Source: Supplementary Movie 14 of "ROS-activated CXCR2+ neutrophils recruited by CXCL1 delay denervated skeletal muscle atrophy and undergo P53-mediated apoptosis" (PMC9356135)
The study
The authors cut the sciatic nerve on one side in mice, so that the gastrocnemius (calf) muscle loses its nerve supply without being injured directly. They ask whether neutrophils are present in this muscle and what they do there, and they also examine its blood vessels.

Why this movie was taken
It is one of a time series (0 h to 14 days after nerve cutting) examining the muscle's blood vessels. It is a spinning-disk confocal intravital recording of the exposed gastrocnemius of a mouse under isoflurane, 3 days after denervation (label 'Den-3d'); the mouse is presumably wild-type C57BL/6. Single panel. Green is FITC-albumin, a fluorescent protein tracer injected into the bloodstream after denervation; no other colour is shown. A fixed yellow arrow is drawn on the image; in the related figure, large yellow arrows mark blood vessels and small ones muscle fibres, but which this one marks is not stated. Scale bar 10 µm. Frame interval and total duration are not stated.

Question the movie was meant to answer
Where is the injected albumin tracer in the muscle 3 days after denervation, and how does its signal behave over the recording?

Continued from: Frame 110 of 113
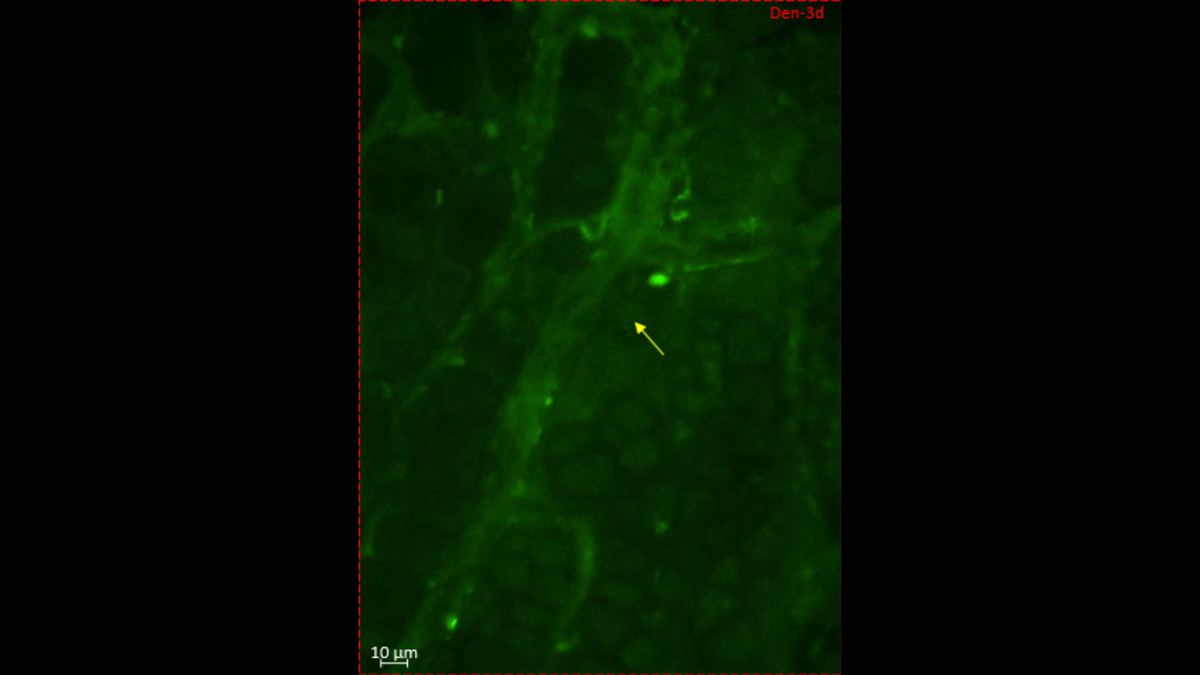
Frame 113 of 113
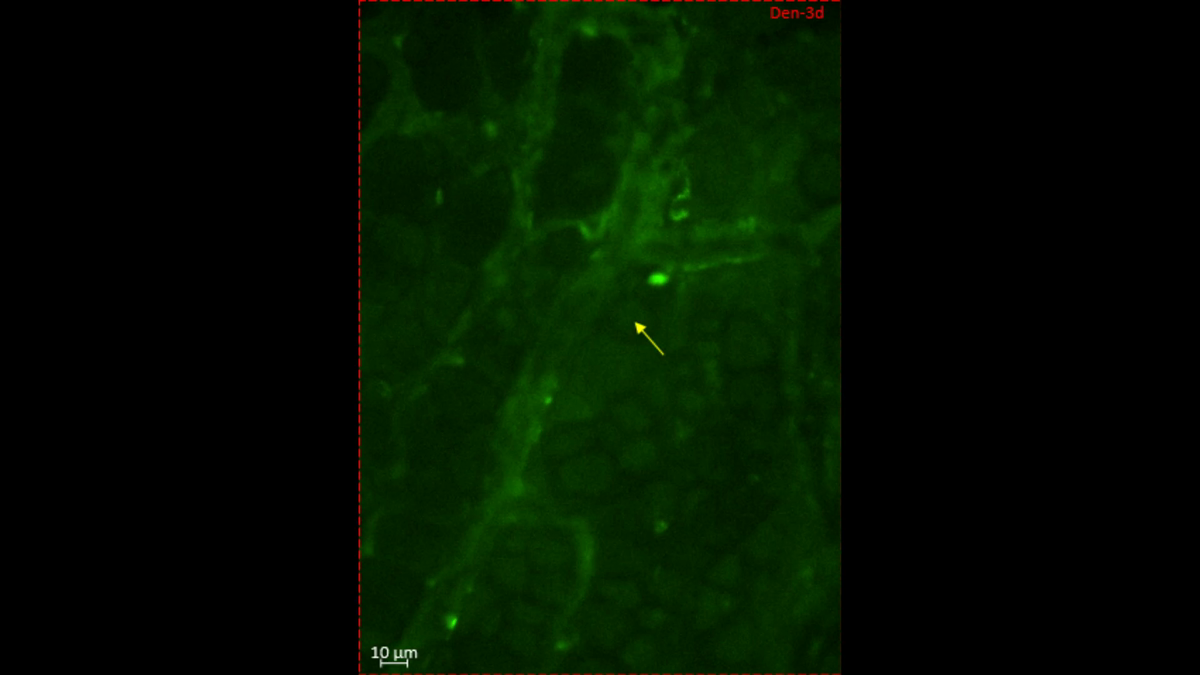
Plasma-rich blood briefly refills the limb beside the junction and is then replaced, so the vessel is still perfused when the recording ends. The limb goes from streaks to an even albumin signal while the trunk develops a dark core, probably red cells travelling along its centre. The stretch next to the junction then dims again, while a plasma-rich segment remains farther along. As the limb fills, an albumin lane curves continuously between it and the side branch. This shows that the two share a stream and would suit a tributary joining a venule, but it cannot exclude a dividing feeder, and flow direction stays unproven.

The bright wall-associated bodies have not moved, and the haze beside the arrow does not rise after this last refill. The recording therefore shows circulating albumin and fixed deposits without visible ongoing leakage. Whether the faint tissue signal is albumin that escaped earlier would need a pre-tracer or uncut-muscle comparison.

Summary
Three days after losing its nerve, the imaged calf muscle still receives blood. FITC-albumin marks plasma and blood cells exclude it, so each vessel brightens or dims as its contents change. No frame interval is given, so times are frame numbers. A trunk about 20 µm wide, probably a venule, joins a limb about 13 µm wide and a side branch about 14 µm wide. Blood composition changed abruptly early on: a second vessel beyond the arrow lost its luminal albumin between frames 10 and 11, the side branch filled over frames 12–15, and the trunk dimmed by about a fifth between frames 14 and 15. The trunk did not regain its first brightness and usually carried a dark, probably red-cell-rich core. The side branch dimmed again from about frame 31. The limb's dimmest stretch came around frames 73–77, before plasma returned. Trunk and limb therefore kept flowing without a lasting plug, but the second vessel did not visibly refill. Patterns were almost new in each frame, so flow direction stayed unproven, with at most a weak statistical lean from trunk to limb. A slow focal drift ran throughout.

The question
The movie answers this partly. Albumin is mainly in the plasma of the branching vessels, and also probably in bright bodies and strands along their walls. The luminal signal flickers from frame to frame, as expected when plasma and blood cells alternate. The patch beside the arrow is bordered rather than diffuse; its signal falls slightly until about frame 76, recovers only part of that loss, and never exceeds its starting level. No front spreads from a vessel. There is thus no visible ongoing leakage at this site. Earlier or slow escape remains possible, because the tissue signal could be albumin, autofluorescence or out-of-focus light. The study's 0 h movie also shows bright bodies along a vessel and thin outlines between fibres, so these features alone do not show a three-day effect; the recordings are not matched in brightness, and no uncut muscle or pre-tracer image was available.

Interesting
First, rounded gaps about 5 µm across hold their places in the limb while blood changes around them: two in the first 12 frames, one of which stays until about frame 25, and another from about frame 71 to 98. They could be leukocytes attached to the wall; the study's separate 3-day movie, described as neutrophils in blood vessels, shows many labelled cells along vessels. A fixed dent in the lumen is an alternative. Confidence: high that they persist, low to moderate on identity. Test: Ly6G label together with FITC-albumin.

Second, the second vessel's plasma signal vanishes in one frame step while its wall deposits remain. Packing with red cells, narrowing or a change in supply are possible, and whether denervation matters is unknown. Confidence: high for the loss, low for its cause. Test: labelled red cells and fast line scans in cut and uncut legs.

Third, a body about 7 µm long at the junction brightens by about half between frames 30 and 113, mostly after frame 82, while most others hold or dim, and moves 2.5–3 µm more than they do. It could be a macrophage or leukocyte holding tracer, or an object coming into focus. Confidence: moderate for the change, low for its cause. Test: z-stacks with macrophage and neutrophil labels. Rounded profiles about 15 µm across also gain brighter centres as focus drifts, later even within the dark fibres opposite; they may be small fibres, fat cells or an optical effect, and lipid and laminin staining would separate these.

